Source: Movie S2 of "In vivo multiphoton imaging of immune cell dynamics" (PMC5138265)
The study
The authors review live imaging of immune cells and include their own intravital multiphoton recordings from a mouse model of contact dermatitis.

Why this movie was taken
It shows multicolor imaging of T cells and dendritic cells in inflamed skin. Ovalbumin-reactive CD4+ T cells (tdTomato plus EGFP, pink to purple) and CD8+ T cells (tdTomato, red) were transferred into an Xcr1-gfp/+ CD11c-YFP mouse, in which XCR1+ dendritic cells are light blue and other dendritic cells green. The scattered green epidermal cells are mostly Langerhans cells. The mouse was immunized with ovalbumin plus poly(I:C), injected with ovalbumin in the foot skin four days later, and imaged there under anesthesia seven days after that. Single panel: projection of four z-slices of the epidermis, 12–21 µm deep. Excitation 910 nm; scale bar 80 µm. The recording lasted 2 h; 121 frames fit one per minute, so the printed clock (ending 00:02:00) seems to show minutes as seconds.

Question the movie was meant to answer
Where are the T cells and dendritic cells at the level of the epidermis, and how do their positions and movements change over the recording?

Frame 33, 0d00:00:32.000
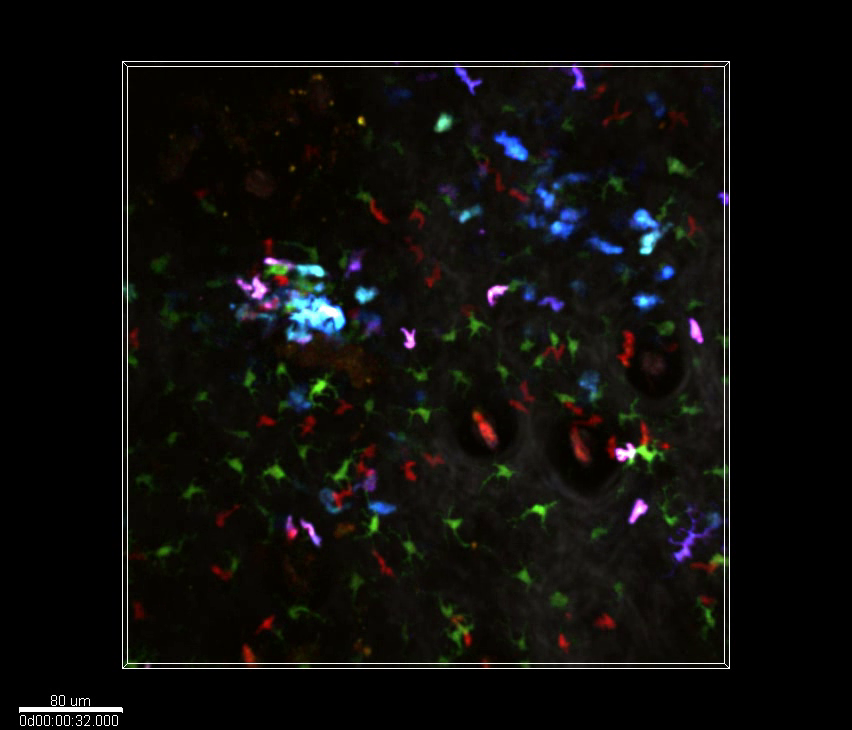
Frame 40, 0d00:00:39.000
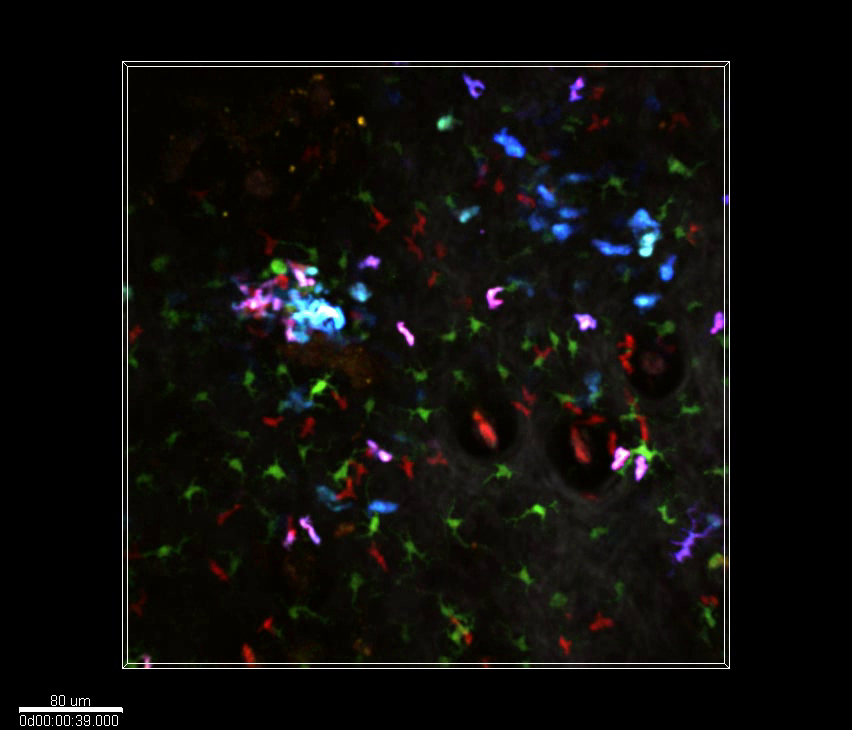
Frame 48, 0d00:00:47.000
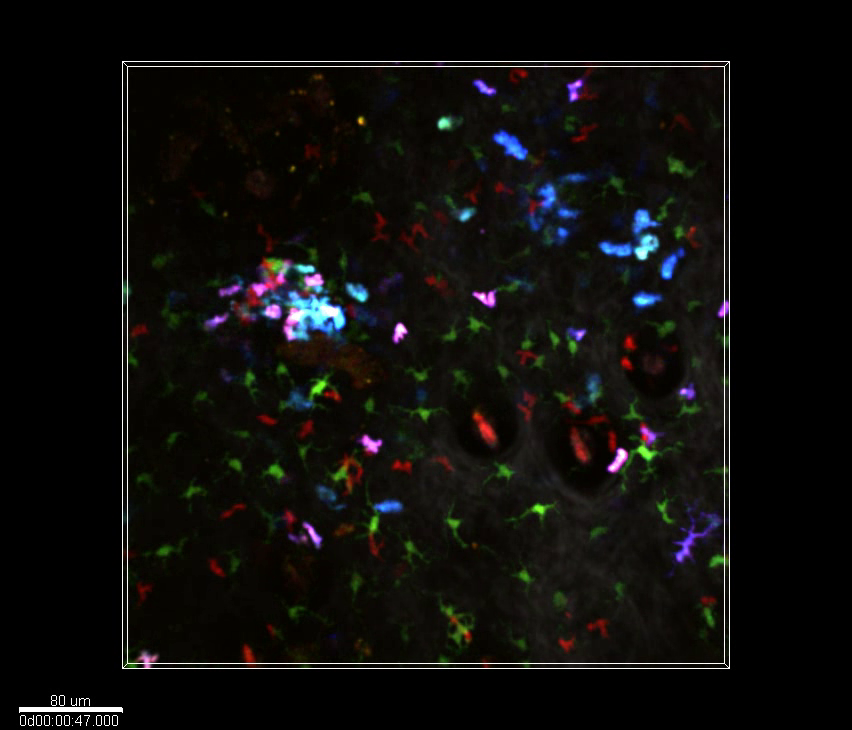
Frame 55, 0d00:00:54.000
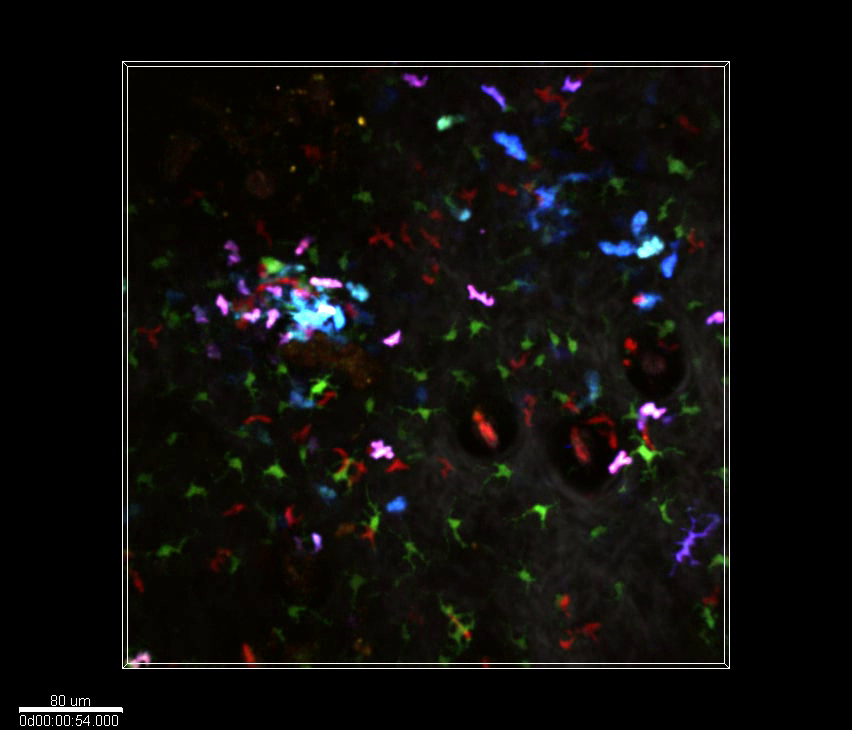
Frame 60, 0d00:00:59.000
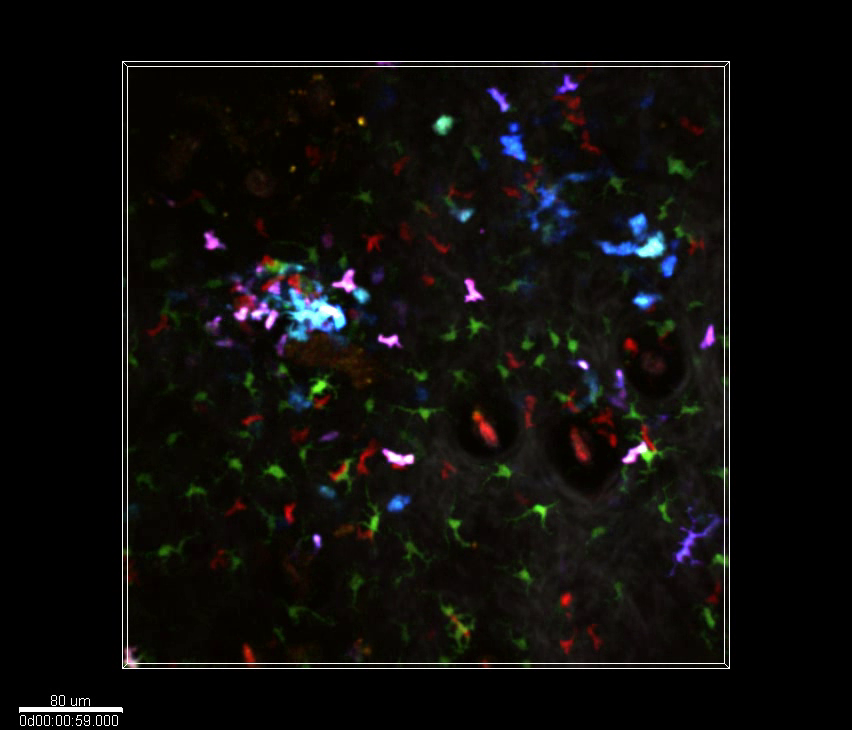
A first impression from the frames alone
CD4+ T cells build up on one side of a stable dendritic core, starting about 30 minutes into imaging. The frames show a few CD4+ cells at the cluster at first, a dense group by about 71 min and roughly twenty cells at the end. Nearly all of the gain is on one flank, and the XCR1+ core changes little. CD4+ signal elsewhere does not rise in the same way. A radially symmetric attractant would fill all sides, so the asymmetry suggests a local source, a vessel or exit route on that side, or a barrier on the other. Known work describes dendritic cell-T cell clusters in contact hypersensitivity, but a one-sided build-up that begins during the recording is not explained by the background. Local recruitment is likely, but retention, entry from deeper layers and a response to imaging itself all remain possible.

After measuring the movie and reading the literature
T cells surface beside a dendritic cell cluster
At one site in one inflamed mouse skin, helper and killer T cells build up in the epidermis on one side of a dendritic cell cluster, above an off-centre T-cell mass in the dermis, and probably come up from below, an entry the authors already describe.

First, what could not be tested. The recording shown omits 21-33 µm depth, so no T cell was seen passing from dermis to epidermis. There is one cluster, one mouse, and no unimaged site.

The observation itself holds. In the epidermal slab, helper T cells within 65 µm of the flank rise from about 2 to 19 in two hours, while helper T-cell signal elsewhere in the epidermis has no upward trend. The gain is nearly all to the west and north-west, with small losses to the east, and the XCR1+ core hardly moves, though its measured area falls by a quarter. Three details of the first reading need changing: the rise is gradual and stepped, not a clean start at minute 30; CD8 cells join, from about 1 to 10, mostly after minute 95; and at dermal depth follicles sit next to the cluster on the north and north-west.

The companion dermal movie gives an ordinary reason for the asymmetry. The helper T-cell mass in the dermis is itself west of the epidermal core and gains cells mainly in western sectors. The epidermal core looks like an off-centre tip of a larger cluster. The match is moderate without shifting the maps (r 0.61), and the dermal CD8 signal is too weak to match.

Cells do not appear to gather sideways. Across three thresholds only one helper T cell crosses an 80 µm ring inward and one to three outward, while the number inside rises by 13-14; CD8 cells show no net inflow. About a fifth of helper T cells near the ring could not be linked, so some lateral entry may be missed. Of 48 newly appearing tracks, 33 brighten, as cells rising into the slab would. Tissue lift is unlikely, because dendritic cells abundant below do not come up with them; glow from deeper cells is not supported.

Upward entry from the dermal cluster is best supported, at about 75%. This favours an option the first reader listed over the local epidermal recruitment it preferred. What triggers entry is untested. An imaging response remains possible, as the dermal cluster also grows during recording. I had noted an epidermal lead over the dermis; it did not survive other regions and thresholds.

The source paper already states that helper and cytotoxic T cells enter the epidermis at the apex of dendritic clusters, citing this movie, and Fig. 1d shows the series. Only the measurements of side, time course and lateral flow are added. Interest is low.

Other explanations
Lateral recruitment within the epidermis (about 10%). For: some objects near the ring are unlinked (23 of 115) and far-field epidermal CD8 area falls 1,555 to 1,171 µm². Against: net crossings near zero for both cell types at all thresholds.
Bulk tissue lift or focus drift (about 8%). Against: flank XCR1+ area falls 126 to 33 µm² while CD4 rises 20 to 967, although the dermis below holds about 780-1,040 µm² of XCR1+ signal that lift should import; collagen and Langerhans checks.
Bleed-through from dermal cells (about 2%). Against: dermal CD4 probability at epidermal CD4 pixels is 0.366 at the same minute and 0.362 at shuffled times.
Retention or proliferation alone (about 5%): retention may add to entry, since vanish events occur (56) but it was not separable; proliferation is unlikely to give 2 to 19 in 2 h (inference).
Separate question of trigger: imaging response about 25%, compatible with upward entry. For: dermal CD4 in the cluster also rises during recording, 1,855 to 3,647 µm², and the brown patch brightens in red 27.5 to 34.1. Against: the patch is not on the gaining side. No unimaged control. The patch may be a southern barrier, but it does not explain the empty east and north-east; vessels are unlabelled.

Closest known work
PMC5138265 (source, opened) is nearest: same event, same explanation. Left as new: only the measured side, time course and lack of net lateral supply, at one cluster.
PMC12759086 (passages opened): CD4 accumulation in CXCL10+/MHC II+ clusters of ear dermis over days; differs in depth and time scale.
PMC4866325 (passages opened): CD4 clusters with antigen-presenting cells around follicles, CCL5-dependent, after infection or contact sensitizer; not an epidermal apex.
PMC8515907 (passages opened): dermal leukocyte clusters in contact hypersensitivity; cites Natsuaki 2014 (Nat Immunol 15:1064), which I did not open.
PMC11971313 (abstract only): neutrophils enter epidermis at hair follicles in irritant dermatitis.
PMC4133397 (abstract only): CD4/CD8 segregation between skin layers in HSV.

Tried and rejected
Withdrawn from my first draft: that the epidermal rise precedes the dermal one. Over 27 combinations of region and threshold the order depends on the choice (quarter-rise epidermis frames 32-39, dermis 20-49, often earlier in the dermis), so no lead or trigger is claimed.
Rejected: drift, repeated frames, focus; bleed-through and bulk lift; sideways CD8 arrival. Appear/vanish totals were not used as entry counts because tracks break.

